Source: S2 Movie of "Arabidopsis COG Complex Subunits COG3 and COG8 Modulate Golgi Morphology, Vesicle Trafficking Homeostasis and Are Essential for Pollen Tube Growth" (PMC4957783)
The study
The authors use T-DNA insertion mutants, GFP fusions and microscopy to ask what COG3 and COG8 do in Arabidopsis thaliana pollen. Both are subunits of the conserved oligomeric Golgi (COG) complex, a vesicle-tethering complex known from yeast and mammalian cells.

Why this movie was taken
It is part of the description of where the COG8 protein is in living pollen. The caption says the pollen tube is wild-type and expresses COG8-GFP (green: where the COG8 fusion protein is). The text indicates the fusion is driven by the pollen promoter LAT52; the caption does not name the promoter. There is no second marker and no treatment is mentioned. Single panel; time-lapse movies in this study were made on a spinning-disc confocal. The printed clock runs from 0 to 58.9 s over 34 frames, about 1.8 s apart if evenly spaced. Scale bar 10 µm.

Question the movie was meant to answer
How is the COG8-GFP signal distributed in a living pollen tube, and does that distribution change over time?

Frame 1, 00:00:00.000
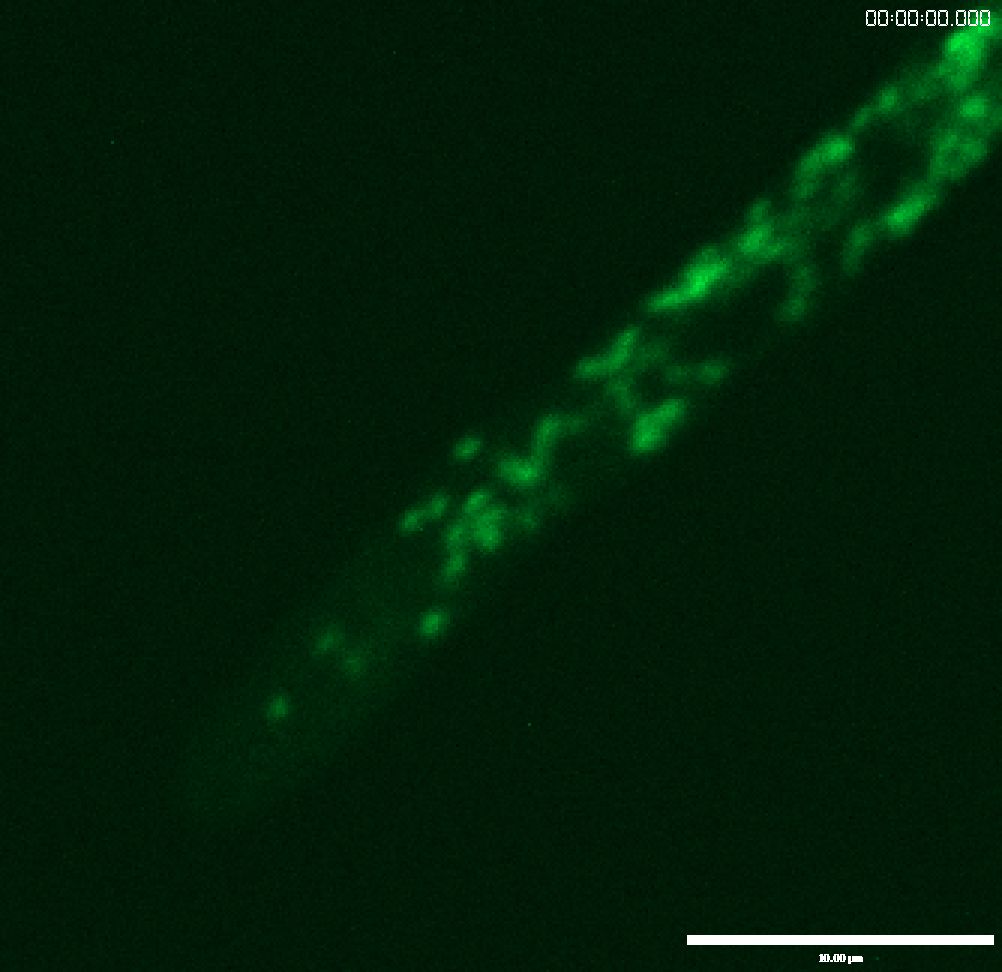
A pollen tube is a single cell that elongates only at its apex, where secretory vesicles deliver membrane and pectin-rich wall material. That cargo is processed in many separate Golgi stacks, which in plant cells are generally carried along actin by myosins. In growing angiosperm tubes, streaming typically runs tipward along the cortex and back through the centre, and larger organelles turn around before the vesicle-rich apex. In yeast and mammals, COG tethers vesicles that return resident enzymes to earlier Golgi cisternae, and COG8 belongs to the lobe B half of the complex. The movie asks where COG8 resides in a living tube and whether its carriers move.

At the start, COG8-GFP is concentrated on discrete bodies, roughly 0.8 µm across when isolated, with a weak haze between them that probably represents unbound cytosolic fusion protein. This fits recruitment to Golgi stacks, though without a second marker other compartments remain possible. The longer patches in the shank are probably stacks too close together to resolve. The bodies crowd the shank, thin out about 10 µm behind the apex, and leave only haze in the last few micrometres, as expected if Golgi stay out of the apical zone. One frame cannot show whether the tube is growing or streaming.

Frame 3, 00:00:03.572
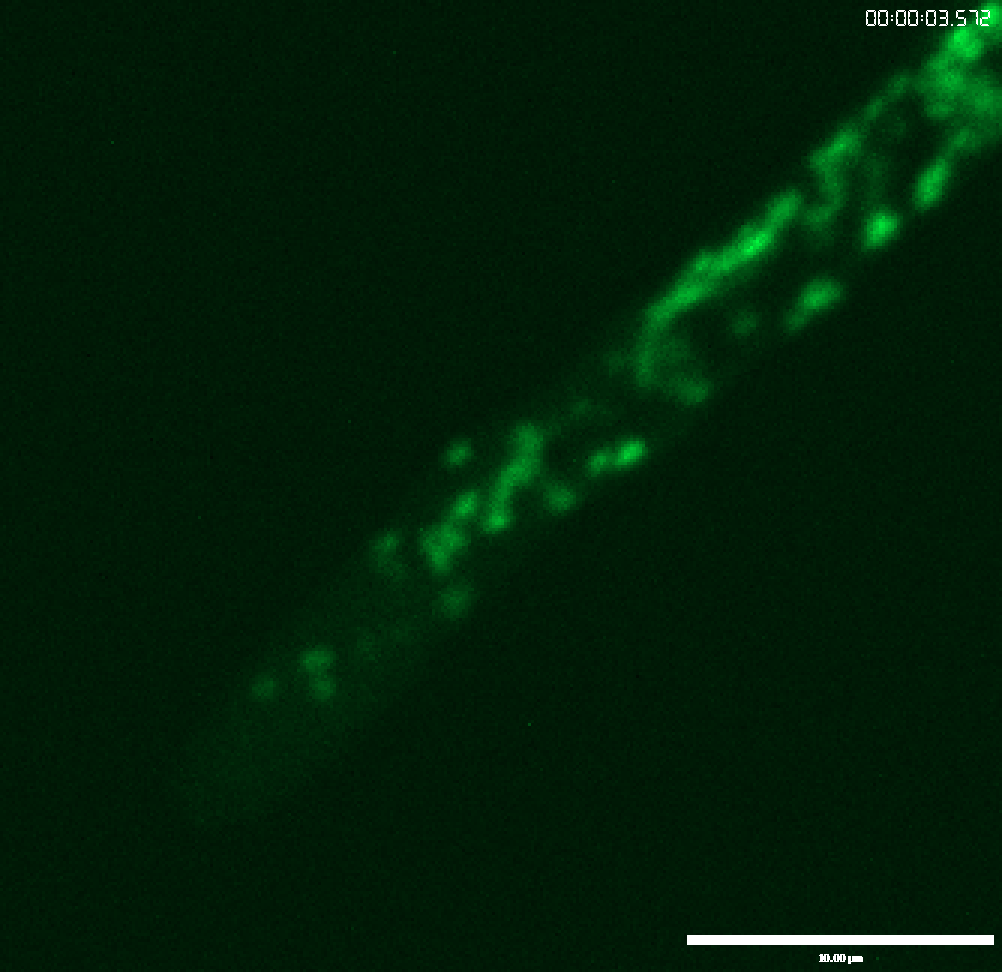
The COG8-positive bodies are being carried through the cytoplasm in both directions, and COG8-GFP stays concentrated on them as they move. Along one flank of the shank, several bodies advance tipward by about 1 to 2 µm in 3.6 s (roughly 0.3 to 0.6 µm/s). Along the opposite flank, patches appear to shift rearward at similar speed and join into a continuous row, although crowding makes individual matches tentative. Opposed directions rule out simple drift of the tube and fit myosin-driven transport on actin. The rearward lane lies off-centre in this plane, so the flow is not a symmetrical fountain here.

One elongated tipward-moving patch resolves into two bodies, supporting the idea that patches are clustered stacks. Nearer the apex, movement is mixed: the leading body shifts sideways rather than forward, while another retreats about 1 µm and dims, perhaps leaving focus. The apical few micrometres remain free of bodies, and any tip growth is too small to detect.

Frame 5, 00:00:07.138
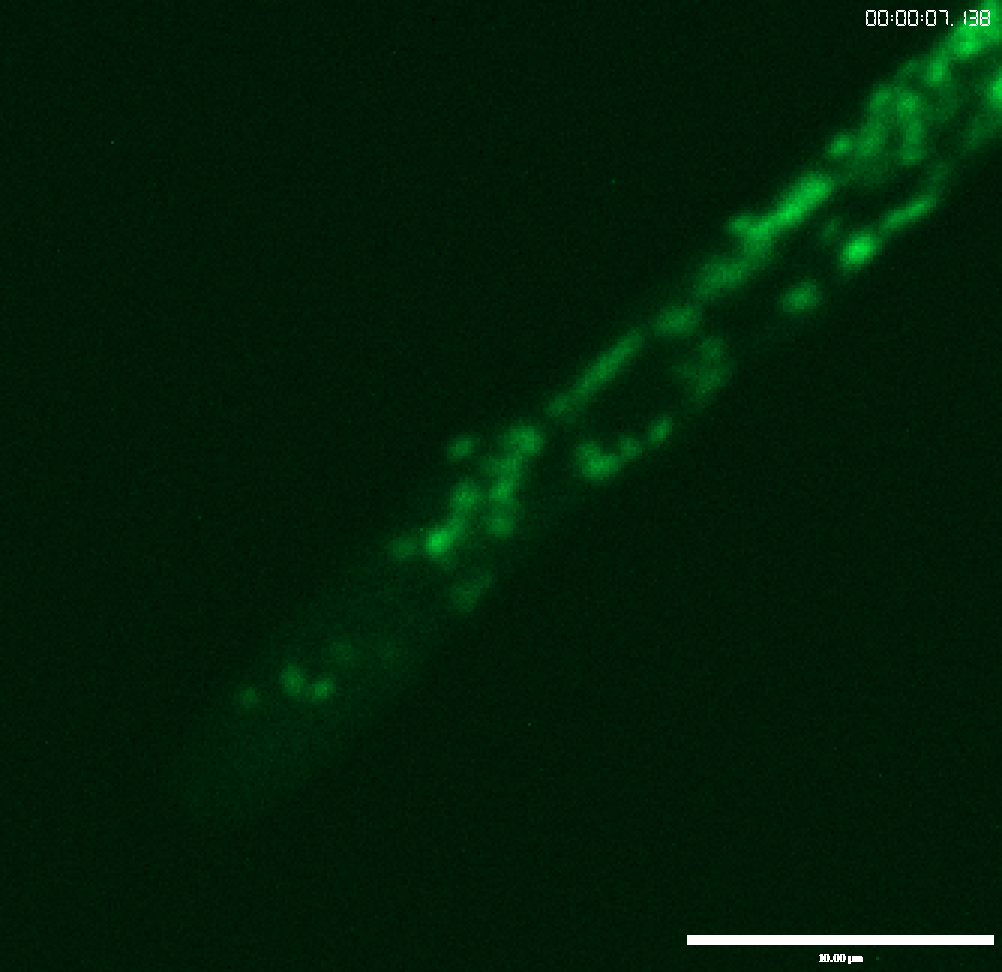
COG8-positive bodies keep moving along both flanks, and the rearward lane is now better supported. Its bright part moves about 1.7 µm away from the apex (about 0.5 µm/s) as the formerly continuous row breaks into separate bodies, so the row was a transient alignment of carriers rather than one tubular compartment. Behind it, an elongated patch fills the gap next to the subapical cluster and extends rearward. It may be bodies leaving that cluster, where streaming could reverse, or entering from another focal plane.

On the tipward flank, speeds differ between neighbours: one body covers about 1.7 µm and closes up behind a pair that has almost stalled. Such stop-and-go motion suggests intermittent engagement of individual stacks with actin by myosin, rather than passive carriage in uniform flow. Near the apex, two bodies creep forward 0.5 to 1 µm, yet the last 4 µm or so stay free of them. The tip shows no measurable extension.

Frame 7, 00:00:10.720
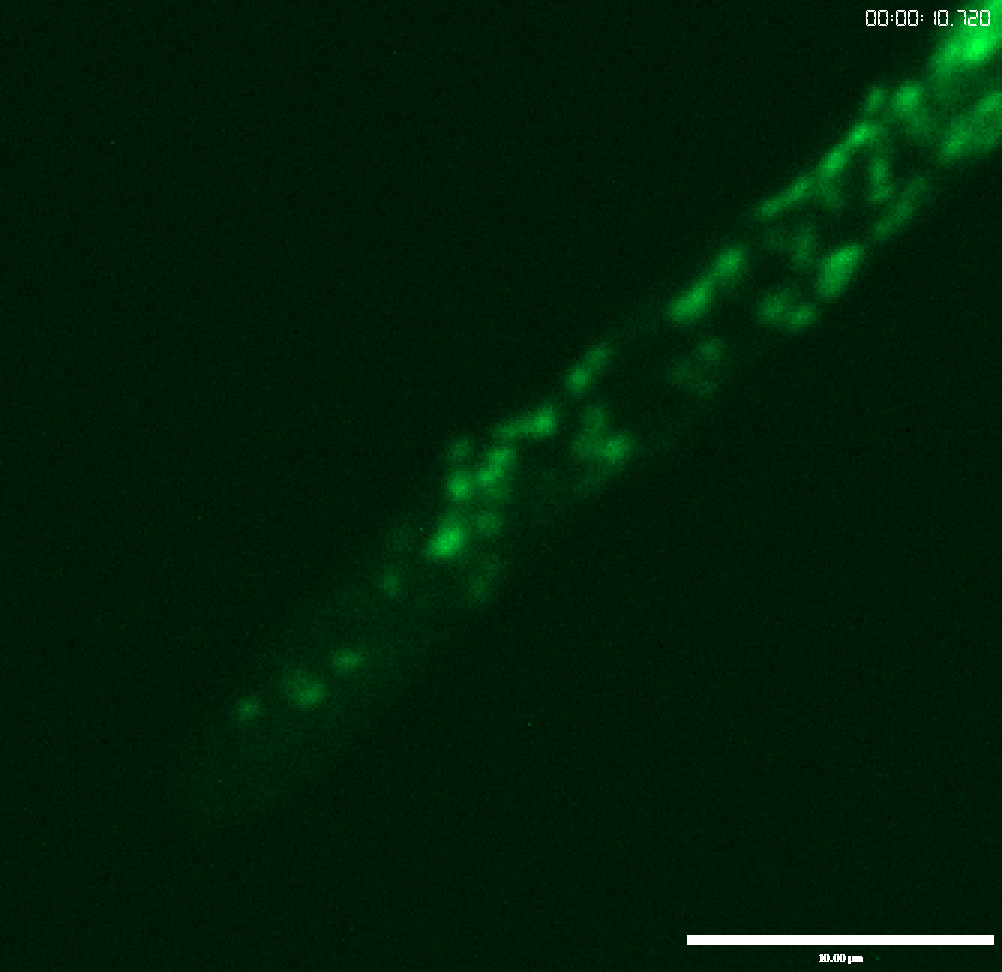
Opposed traffic continues, most clearly in the rear shank. On the rearward flank, the brightest COG8-positive patch carries on about 2 µm away from the apex (roughly 0.6 µm/s) and opens into separate bodies, while a fainter group nearer the apex moves back about 1 µm. On the other flank, the brightest body advances about 0.8 µm. Two separate streams therefore persist, as expected of actin cables of opposite polarity. Farther forward they are less orderly: the long patch behind the subapical cluster shrinks and dims, probably as bodies leave focus, and the front of the tipward row stalls. Neighbouring bodies lie about as far apart as they travel between frames, so the motion of a whole lane is more secure than any single match.

At the front of the subapical cluster, the brightest body is stationary while a faint neighbour advances steadily by about 1.2 µm (0.3 µm/s), which favours individual motor engagement over uniform flow. Closer to the apex, two bodies converge until they cannot be resolved; this is proximity, not evidence of fusion. The apical zone remains clear, and 3.6 s is too short to judge tip growth.

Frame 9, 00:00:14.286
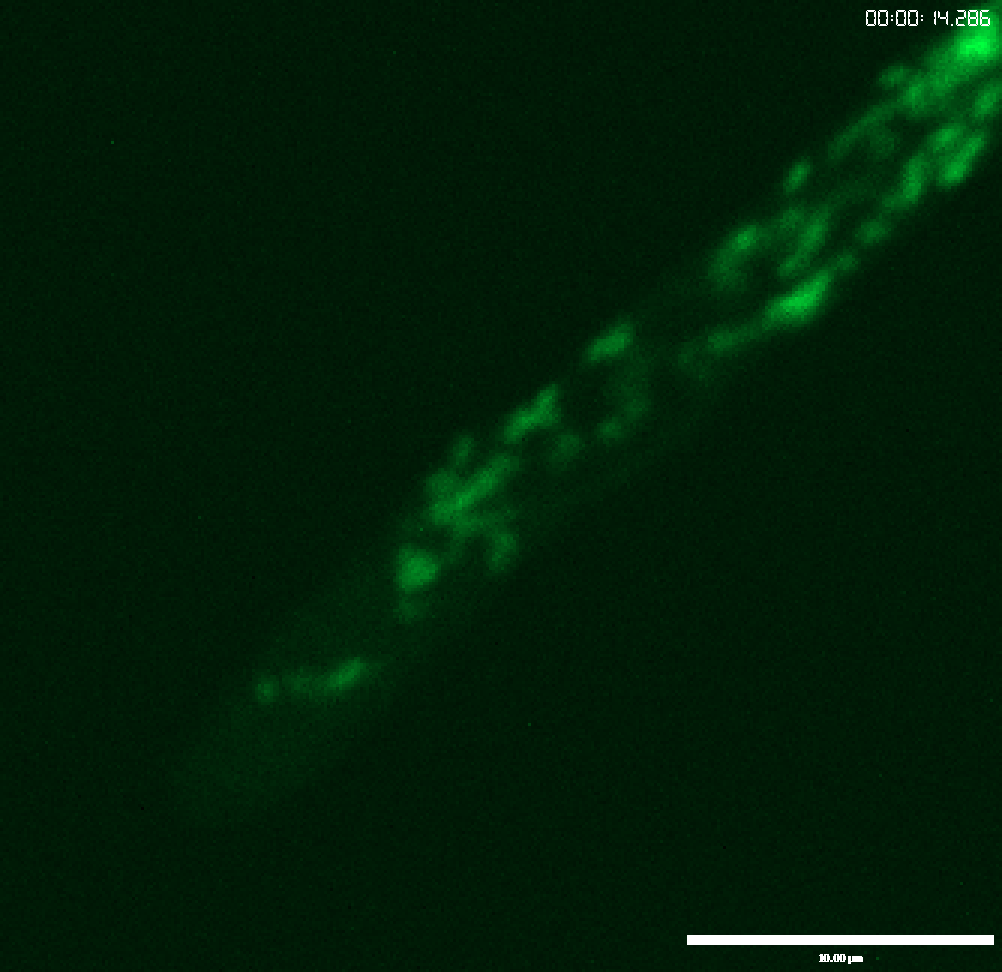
Opposed streaming continues across much of the shank, though individual carriers still stop and start. On the tipward flank, the brightest COG8-positive body advances about 1.6 µm (0.45 µm/s). The patch ahead of it barely moves at first, then seems to surge tipward and draw out into a trailing row, as if newly engaged by motors. On the other flank, two groups shift about 1 µm rearward while the next one toward the tip nearly holds position.

The bright body leading the subapical cluster, stationary before, now moves about 1 µm tipward, and much of the cluster's front shifts with it. Its faint neighbour crosses sideways and ends just ahead of it, so the subapex mixes axial and transverse movement. The most apical body retreats about 0.8 µm, consistent with turnaround before the tip, and lines up with two nearly stationary neighbours, probably along a shared actin track. COG8-GFP remains on discrete bodies, and tip growth is still unresolved.

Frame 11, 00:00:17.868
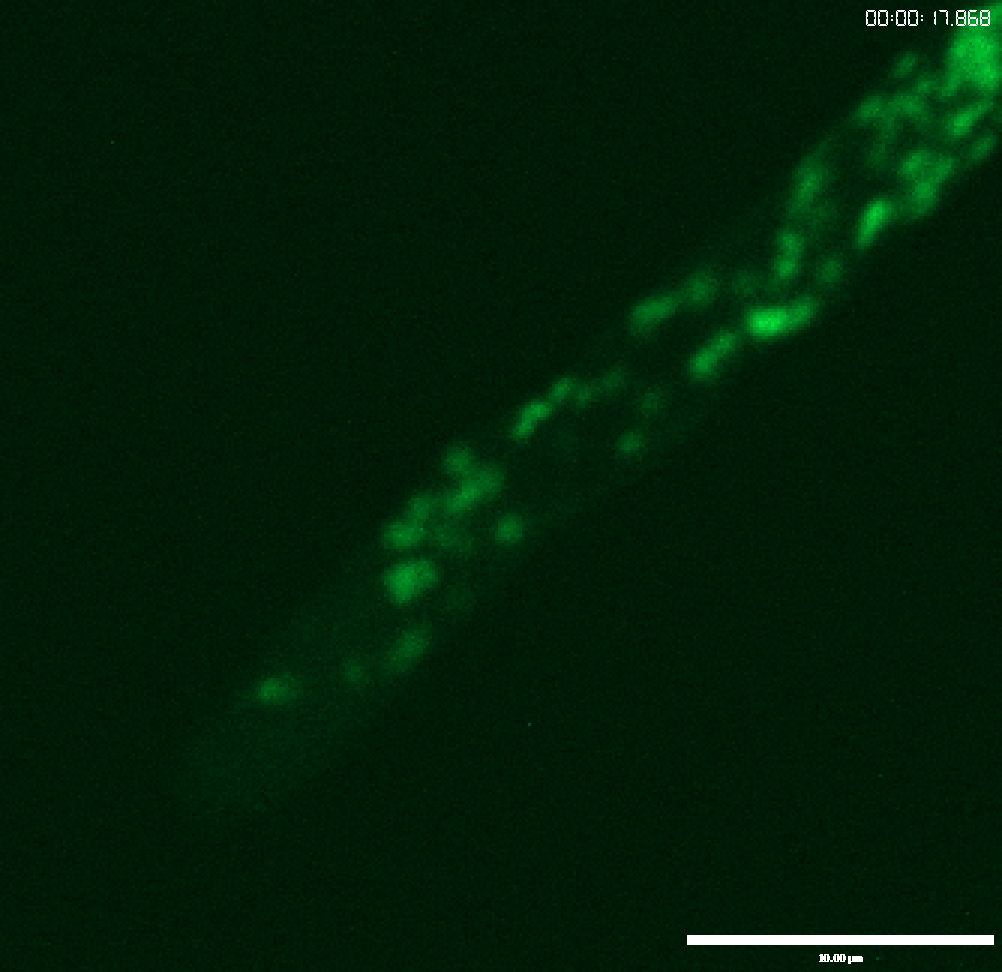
The subapex now moves two ways at once. On one side, the rearmost of the three aligned COG8-positive bodies withdraws about 2.3 µm from the tip (about 0.6 µm/s), which supports turnaround before the apical zone, while the most apical body hardly moves. On the other side, bodies at the front of the subapical cluster advance 0.5 to 1 µm. The withdrawing body lies toward the flank that carries tipward traffic farther back, and the cluster advances on the flank that carries rearward traffic. The subapex may therefore hold a small circulation running opposite to that of the shank. In other pollen tubes, short subapical actin bundles are distinct from the long shank cables [PMC6321563], which could give each region its own tracks; no actin marker is present here to test this.

In the shank, one body on the tipward flank advances about 1.8 µm, while those on the opposite flank travel similar distances rearward. With the cluster edging forward and the lane behind it moving back, the cytoplasm between them begins to empty. The brightest body on the tipward flank advances about 1 µm and slows. A curved patch between the lanes appears briefly, then separates into at least two bodies, so it was probably a chance alignment of carriers. The tip shows no measurable extension.

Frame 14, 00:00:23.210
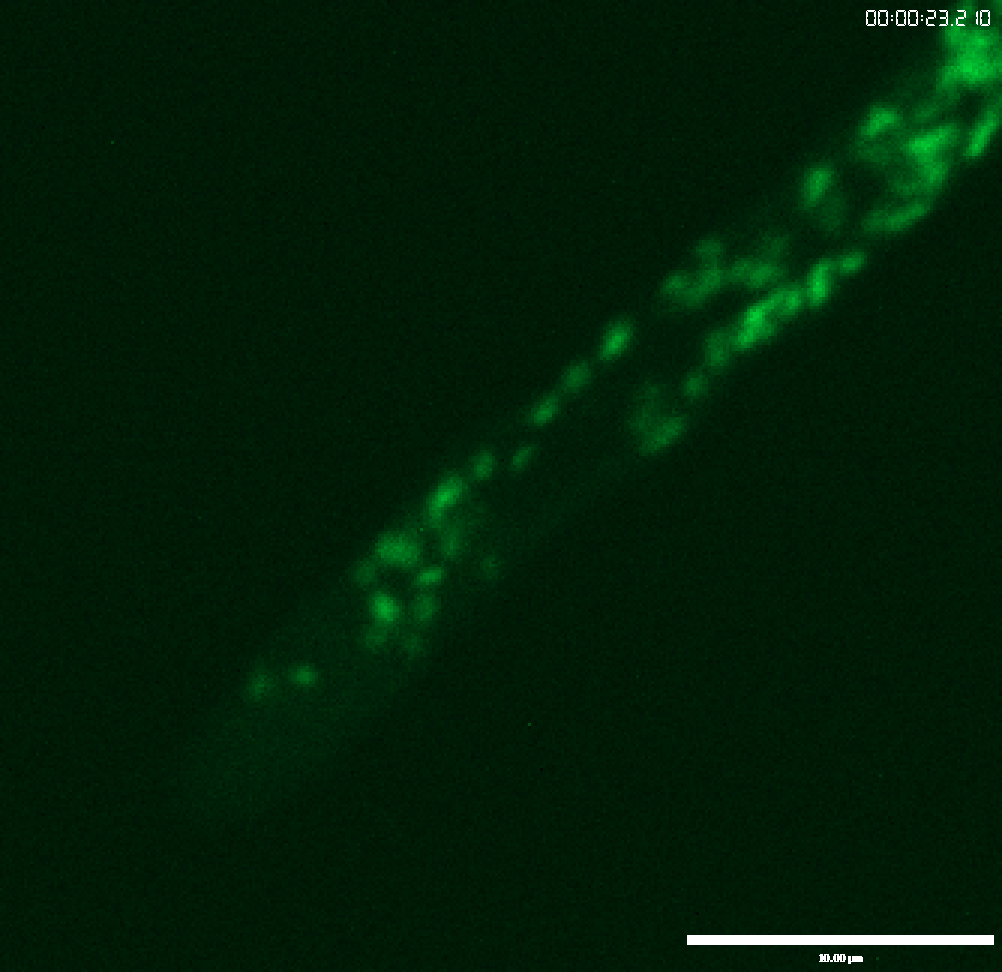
The tipward stream is bunching behind a stall while the opposite lane keeps carrying COG8-positive bodies rearward. The brightest body on the tipward flank gains little net ground in 5.3 s. Two followers close up behind it, the hinder one advancing about 2.6 µm, mostly before the last step, then slowing sharply. The result is a crowded row with a sparse stretch ahead. Stalled stacks may have detached from myosin or become tethered, for example to ER.

On the rearward flank, one body travels about 2.3 µm (0.4 µm/s), accelerating, as its row stretches into separate carriers, and others string out behind it from the rear of the subapical cluster. The rest of the cluster drifts the other way, about 0.7 to 1.2 µm toward the tip (0.1 to 0.2 µm/s). Bodies are thus parting in both directions from a region about 14 to 16 µm behind the tip, and few remain there.

The most apical spot separates into two bodies, one retreating about 1 µm and the other edging tipward. The bright subapical leader likewise resolves into two, one carried forward and one left behind. Both were therefore probably unresolved neighbours rather than the single bodies I described. The apical zone stays clear, with no measurable extension.

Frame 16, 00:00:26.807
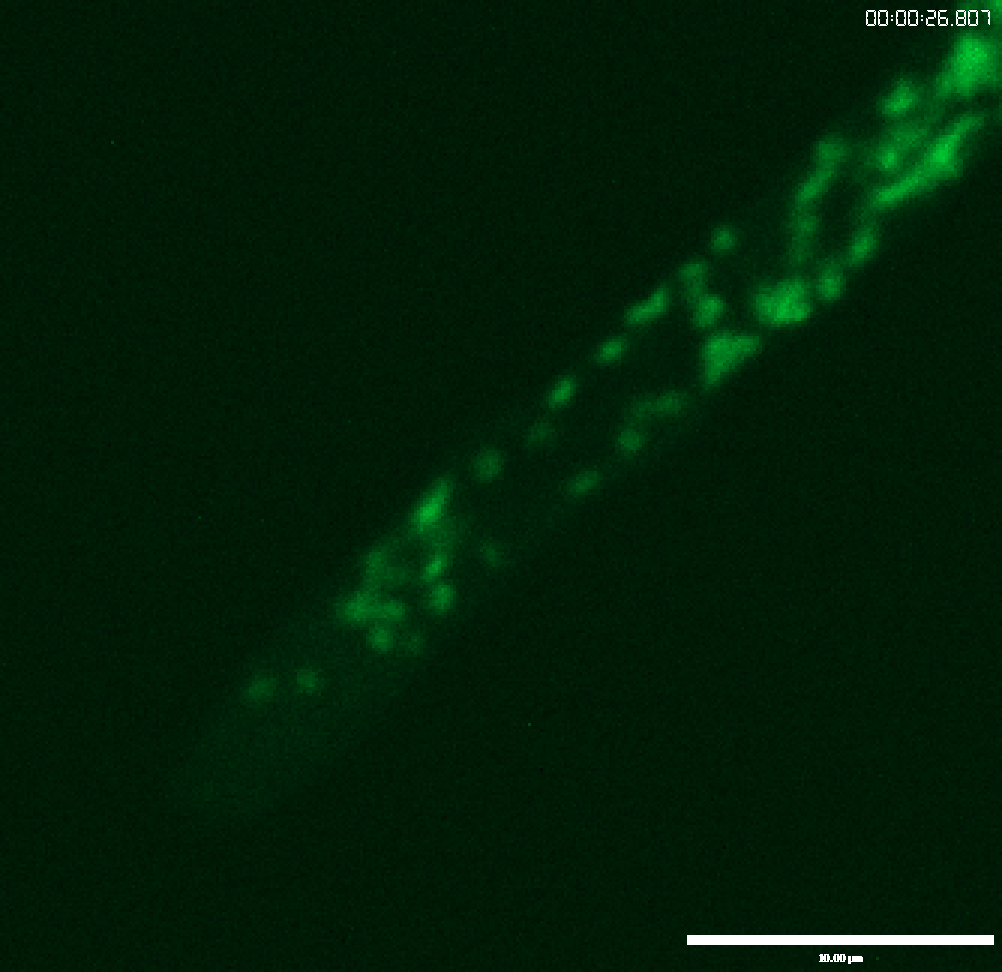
The tipward backlog is clearing from its front. The foremost COG8-positive patch stretches out, and its lead body runs about 2.8 µm into the sparse stretch (about 0.8 µm/s, the fastest run I have measured so far, if matched correctly). Another body trails behind it. The brightest material in the row gains only about 1 µm and gathers into two compact clumps. Departure one body at a time suggests stacks re-engage myosin individually; the clumps may be overlapping stacks rather than fused ones.

On the rearward flank, the leading two carriers travel about 1.4 to 1.5 µm, one slowing as the other speeds up, and followers cover about 1 µm. The body next to the subapical cluster barely moves, and the cluster's rear member edges tipward, so this interval does not show the cluster feeding the lane, as I proposed.

The two most apical bodies have nearly stopped, so their withdrawal is intermittent. COG8-GFP remains punctate and the apical zone clear, without measurable extension.

